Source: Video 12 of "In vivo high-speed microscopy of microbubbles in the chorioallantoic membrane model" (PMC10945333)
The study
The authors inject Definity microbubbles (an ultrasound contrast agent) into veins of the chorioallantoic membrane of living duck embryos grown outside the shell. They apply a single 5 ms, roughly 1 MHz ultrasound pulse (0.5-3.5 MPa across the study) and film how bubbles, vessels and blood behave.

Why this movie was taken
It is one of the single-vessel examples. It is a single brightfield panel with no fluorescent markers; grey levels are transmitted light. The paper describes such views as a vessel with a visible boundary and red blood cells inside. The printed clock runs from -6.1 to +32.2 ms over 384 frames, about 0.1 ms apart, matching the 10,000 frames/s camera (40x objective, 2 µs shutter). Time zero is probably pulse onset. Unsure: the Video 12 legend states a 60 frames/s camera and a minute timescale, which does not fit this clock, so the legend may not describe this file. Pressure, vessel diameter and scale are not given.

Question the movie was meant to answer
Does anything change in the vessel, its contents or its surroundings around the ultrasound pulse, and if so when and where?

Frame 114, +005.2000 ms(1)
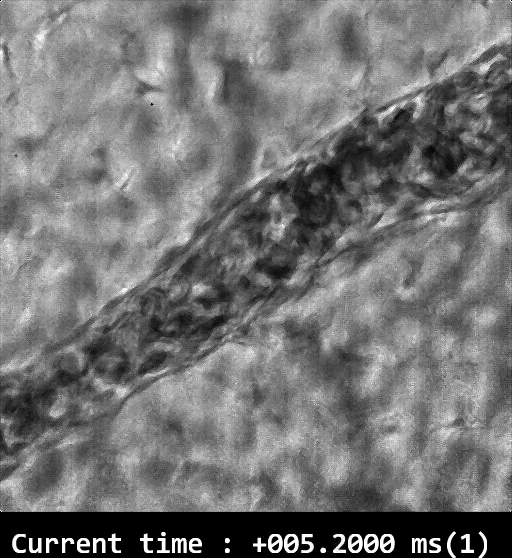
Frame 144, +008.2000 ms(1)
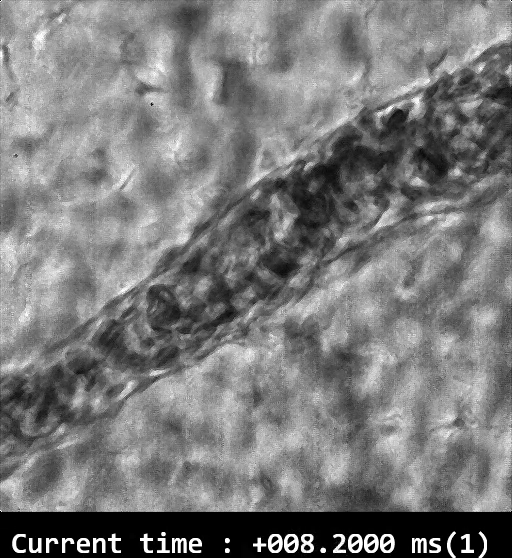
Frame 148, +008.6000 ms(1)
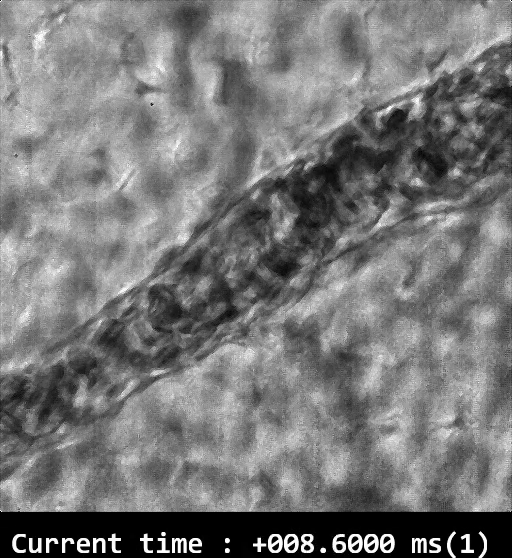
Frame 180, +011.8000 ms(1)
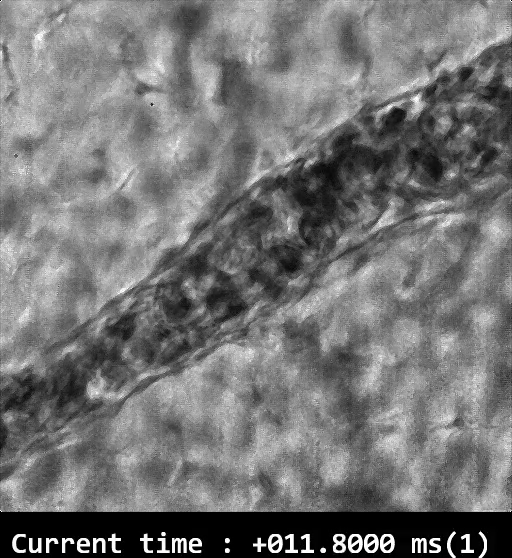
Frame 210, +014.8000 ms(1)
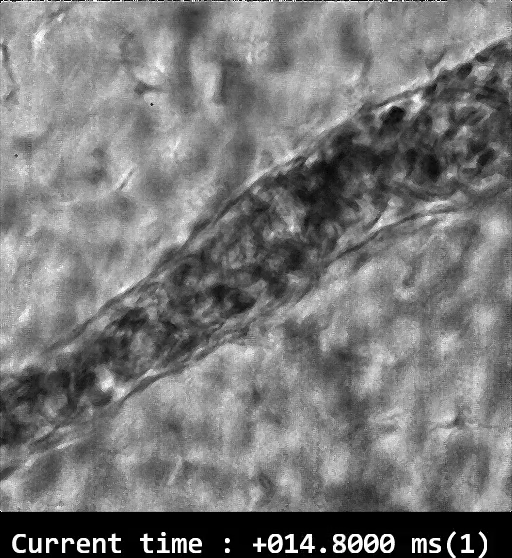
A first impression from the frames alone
A dark rounded body with bright crescents stays fixed to the upper wall while the blood drifts past. From the first sharp frames after the drive, a very dark rounded profile flanked by bright crescents sits against the displaced upper wall. It is not recognisable there before the pulse. It keeps its place along the vessel through the last frame while other far-end cells drift by a good part of a cell length. It moves only slightly outward, with the wall, and flattens against it as the crescent on its inner side thins. The notes follow a different rounded profile, near the narrower end, that drifts and breaks up. This one behaves as if attached. It could be a residual gas bubble on the wall, a red cell lodged in a wall pit, or a swollen or rounded endothelial cell; the frames do not decide. Any of these would mark a point injury at the site of the bubble event.

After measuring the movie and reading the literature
Dark wall-side cell slows with its neighbours
After an ultrasound pulse, a dark, bright-edged body stays beside a small vessel's wall, but most other points beside the wall barely move either, so nothing shows that it is stuck there or marks an injury.

What cannot be tested comes first: the file has no focus series, no colour, no label and no resumed flow, so the body's identity and any adhesion stay untested. This is one body in one movie.

At time zero (frame 62) a very dark bubble mass appears at the upper-right edge, the vessel narrows and the field blurs. Blood and wall then run back down-left and slow smoothly (kymographs). The image sharpens at frames 111-112, as the 5 ms drive ends.

The dark, bright-edged body is real and can be followed to the last frame. It moves outward by about 10 px while the wall line moves 12 px, so "with the wall" holds. The core on the bubble side does drift past it: 0 of 8 retained points moved as little, median 21 px.

The rest needs correcting. The body did not arise at frame 114: as a blurred profile it can be followed back to about frame 66, roughly 31 px further right. It is not exactly fixed: nine seeds give 1-7 px along the vessel, other templates 2-9 px, and the wall itself moves about 6 px. It is not singularly dark.

The deciding comparison is with its own layer. Of 25 near-wall points that passed forward-backward tracking (of 52 tried), 18 moved no more than the body and 23 no more than 9 px. On the bubble side alone it is 6 and 10 of 12. These sites overlap, so they are not independent cells. Blood was also at rest before the pulse, and late flow converges on this stretch from both ends. Staying put here for 27 ms does not show adhesion, though it does not exclude it.

Gas is unlikely: no expansion is seen, its flicker in frames 70-110 is ordinary (11 of 18 other vessel points flicker more), and it loses only 13% of its dark area. The camera cannot resolve 1 MHz oscillation, so quiet gas is not strictly excluded. A wall structure is possible, since a bright wedge with a dark sliver lay near this site before the pulse; template matching neither links nor rules it out. The visible bubble event was 60-100 px away, so a point injury at the bubble site is not supported.

Fig. S8B appears to show this vessel at 1 min, dilated, with a clot and a leakage arrow at the upper wall. A link to that leak is untested. Most likely this is a red cell, or a few, in the slow wall layer. Low score.

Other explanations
1) Blood cell truly adhering to the wall: about 0.16. For: it moves with the wall, and core points on the same side move about 21 px. Against: most near-wall points also hardly move, and the body does slip 1-9 px, so adhesion is not needed. Test needed: tracking once flow resumes; not in this file.
2) Rounded endothelial cell or a fixed wall structure: about 0.08. For: body and wall line moved by similar amounts after frame 66; a bright wedge and dark sliver lay nearby before the pulse. Against: template matching does not link them. Sliver to later frames NCC 0.53-0.67; body (frame 112) back to frame 61 gives 0.85 at a different place, above the null 90th percentile (0.82) but below its maximum (0.91), so this test does not settle it.
3) Residual gas bubble on the wall: about 0.06. Against: no expansion there in the sharp or blurred drive frames viewed; its frame-to-frame brightness change in frames 70-110 is ordinary (0.008 against a median of 0.008; 11 of 18 other vessel points fluctuate more). It does not shrink away over 27 ms (only -13% in area), and the visible bubble event is about 60-100 px away. Against this reading of mine: it did shrink slightly, and 10,000 frames/s cannot resolve 1 MHz oscillation, so quiet gas is not strictly excluded.
Focus change at frames 111-112 explains the apparent onset, not the body itself.

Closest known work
PMC10945333 (source; opened) is nearest: same vessel in Fig. S8B with clot, dilation and leakage at 1 min, and red cells drawn toward the bubble. What differs: no mention of this one body on the millisecond scale.
PMC9800738 (opened by keyword): clots as red cells that move slowly or become trapped after ultrasound in tumour vessels; slower timescale.
PMC11798480 (opened by keyword): bubbles moving and extravasating in brain microvessels; no attached residual body in the passages read.
Five searches returned no title on a single wall-side body after a pulse. Left as new: only the description of one cell, with no shown adhesion.

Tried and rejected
Linking the body to the pre-pulse sliver by template matching: no clear match. Tracking through frames 61-64: scores fall and tracks jump with blur and large displacement, so origin before about frame 66 is not claimed. Absolute darkness as a bubble test: other patches are as dark or darker. One population-tracking script returned nothing and was rerun with fewer points and 4-frame steps. Its whole-core sample is mixed because the stagnation region lies inside it (7 of 22 core points moved no more than the body), so the bubble-side subset is the cleaner contrast.

